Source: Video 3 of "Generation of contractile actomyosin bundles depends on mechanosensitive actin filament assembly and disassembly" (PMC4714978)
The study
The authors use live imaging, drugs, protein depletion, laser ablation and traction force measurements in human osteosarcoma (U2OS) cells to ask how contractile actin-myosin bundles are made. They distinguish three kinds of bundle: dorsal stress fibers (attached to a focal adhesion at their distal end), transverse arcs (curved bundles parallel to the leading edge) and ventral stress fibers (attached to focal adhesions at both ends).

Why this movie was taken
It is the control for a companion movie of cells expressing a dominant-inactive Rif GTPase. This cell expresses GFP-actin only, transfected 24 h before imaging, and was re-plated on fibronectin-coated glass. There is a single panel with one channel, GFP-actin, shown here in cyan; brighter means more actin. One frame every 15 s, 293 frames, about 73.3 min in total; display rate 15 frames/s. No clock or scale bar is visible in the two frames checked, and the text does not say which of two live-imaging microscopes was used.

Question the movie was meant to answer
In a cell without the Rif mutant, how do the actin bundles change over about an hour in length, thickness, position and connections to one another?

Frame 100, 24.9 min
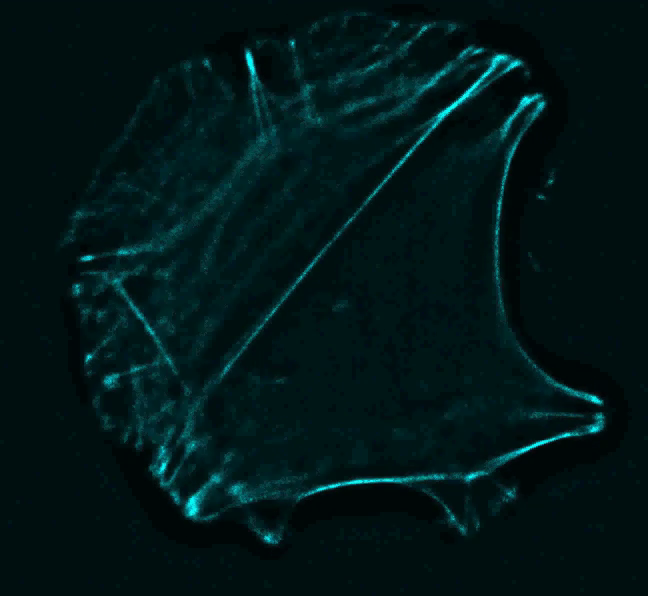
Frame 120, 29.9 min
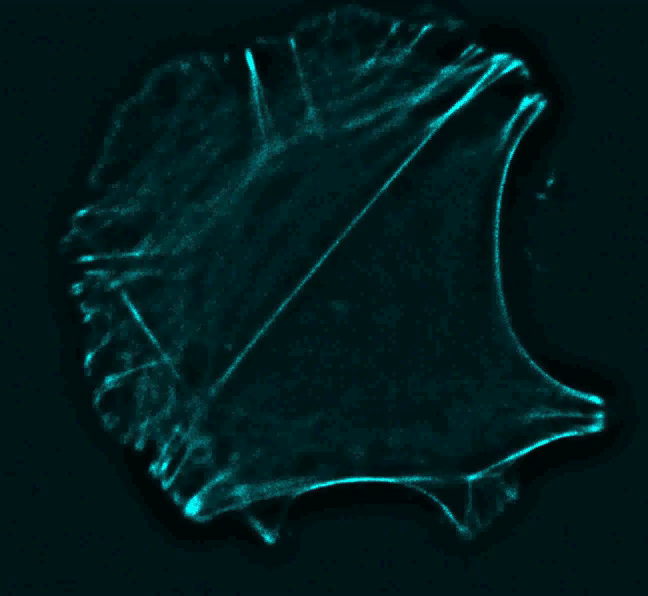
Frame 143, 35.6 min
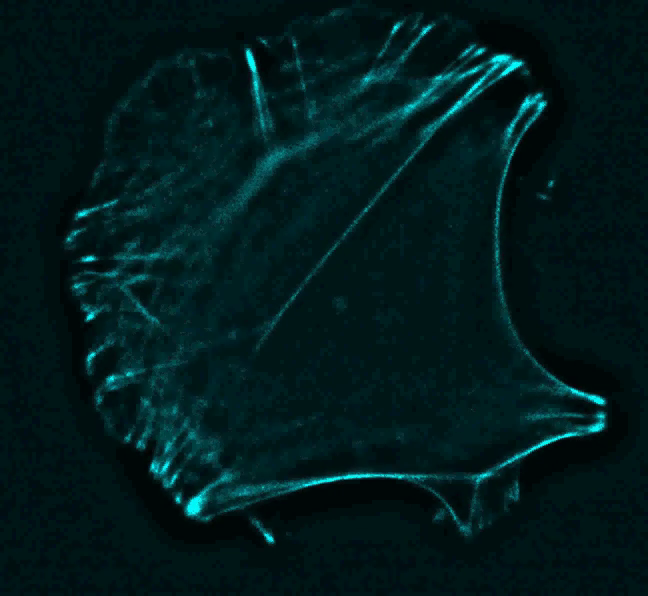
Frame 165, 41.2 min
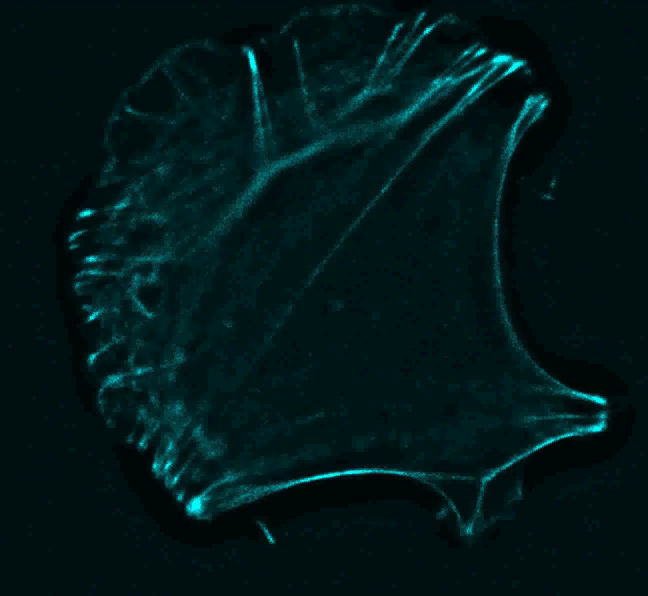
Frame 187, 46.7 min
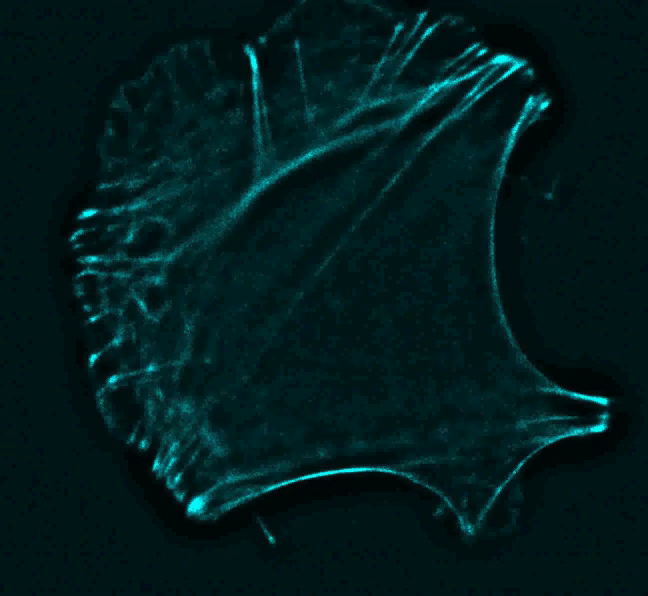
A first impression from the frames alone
A cable with no visible flank anchor stays straight for over 15 min while it thins. Seen: after about 28-29 min the cable has no traceable link at the flank. Its tip becomes tapered and retreats over minutes, yet the cable stays almost perfectly straight and narrow until most of it disappears at about 47-48.5 min. It does not buckle, curl or snap back. Established: cut stress fibers under tension recoil within seconds. Inference: either an invisible anchor persists (a few filaments, or a part out of focus), or the cable is held along its length by cortex, substrate or cytoplasmic network, so it could dissolve without being tensioned end to end. The second option would mean straightness is not evidence of two end anchors.

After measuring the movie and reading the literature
Fading actin cable stayed attached longer than thought
In one cell, a long actin cable that seemed to float free at one end kept its link there about three minutes longer than first read, then pulled back to where a faint side bundle met it, and faded along its whole length while staying nearly straight.

No test here measures tension, and this is one event in one cell. What follows corrects the description; the mechanism is untested.

The first reader saw a long actin cable lose its flank anchor at 28-29 min yet stay straight until about 48 min, and asked whether straightness really implies two anchored ends. The straightness and thinning are real. The timing, and the lack of any link, are only partly right.

The cable stays within a sagitta of 3.5 px over a 250 px chord until it is lost; the tracker fails clearly once it is gone. The flank link keeps its contrast to frame 122 and collapses at frames 125-128, about 31-32 min. The tip then retreats 74 px, roughly 6 um, in 3 min and stops for nearly 3 min. It stops where a faint bundle from a flank dorsal fiber meets the cable. At frames 136-146 this bundle's contrast is several times that of control lines, and a 3-5 degree kink forms nearby. So much of the first half of the supposed free-ended period has a visible attachment or contact.

Several results weaken the idea that this bundle catches the tip. Its signal is near control level early on; the kink outlasts it; a similar bow existed at frame 90; and the stopping point is defined by an intensity threshold beside a bright spot. A two-dimensional image cannot tell binding from crossing.

Two periods remain without a clear end link while the cable is straight: about frames 128-134, and 156-191, the last nine minutes. A faint trace continues past the apparent tip, so a thin link is possible; so are lateral support and bundle stiffness. A slack bundle need not buckle, so straightness alone does not measure tension (inference). Beads slide toward the anchored corner, so the cable is not fixed in place; whether they speed up at release is not established.

Fading covers the whole length, with half-times from 14 min near the anchored end to 5 min distally, and begins before release. The bottom edge bundle stays bright, but the right edge cable also thins. Tip retreat exceeds bead movement, so much of it is actin loss.

The paper shows this cell and marks the cable as a ventral stress fiber at 20.5 and 30 min; it is nearly gone at 48.3 min, without comment. Its general rule is that bundles lacking tension disassemble. Spontaneous stress-fiber failure is known. None of 4 other movies shows a repeat. I judge it a new case of a known kind.

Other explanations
(a) Faint or out-of-focus continuation to the flank (first reader's invisible anchor). For: a faint trace runs beyond the apparent tip on the same curve at frames 160-190. Against: the direct segment drops sharply at 125-128. About 0.4 for the late period; not exclusive.
(b) Held along its length by cortex, substrate or cytoplasmic network (first reader's second option). For: straight at 156-191 with no clear end link; retreat takes minutes. Against: beads slide axially, so it is not fixed in place. About 0.3; not tested.
(c) Straight by bundle stiffness: a slack bundle need not buckle unless compressed. About 0.3; not tested.
(d) Bleaching or focus: the bottom edge bundle keeps most of its intensity, but the right edge cable does not. About 0.05 as main cause; local focus change at the tip not excluded.
(e) Disassembly first, release second: amplitude at s=80-130 falls from frame 90 on. About 0.4; compatible with the main reading, but reverses its cause.
(f) Side bundle merely crosses the cable, and the plateau is set by a bright spot and the threshold. About 0.3; one channel in 2D cannot separate crossing from binding.

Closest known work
Nearest opened: PMC3749209 (passages): spontaneous thinning and elongation at 2-5 um strain sites in mouse fibroblast stress fibers, catastrophic breaks with rapid retraction, and slow pulling apart in zyxin-null cells with paxillin knockdown. Same: spontaneous failure of a stress fiber. Differs: here failure is at the flank end, retreat takes minutes, and a side bundle meets the stopping point. What is left as new is only that sequence, in 1 of 1 event.
PMC4714978 (source, opened): same cell and cable; general rule that bundles without tension disassemble.
PMC4559901 (opened, passages): retraction of laser-cut fibers with drag from actomyosin crosslinks; imposed cut, other cells.
PMC7877910 (opened, passages): thin stress fibers embedded in the cortex of U2OS cells; cites Vignaud et al. 2020 on stress fibres embedded in a cortical network, which I did not open.
PMC5477492, PMC8610420, PMC6281606: search results only, not opened.

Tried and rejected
Dynamic-programming bead tracks hit the slope limits and were discarded. Wide-window correlation was unreliable in the event; chained correlation passed synthetic strains but remained weak at frames 126-136. Drift estimate from a crop with the moving lower edge not used. Relative-threshold tip unstable after frame 157. Pure elastic shortening rejected, since intensity is lost as the tip retreats. Whole-field bleaching as main cause rejected. No repeat found in Videos 4-7.

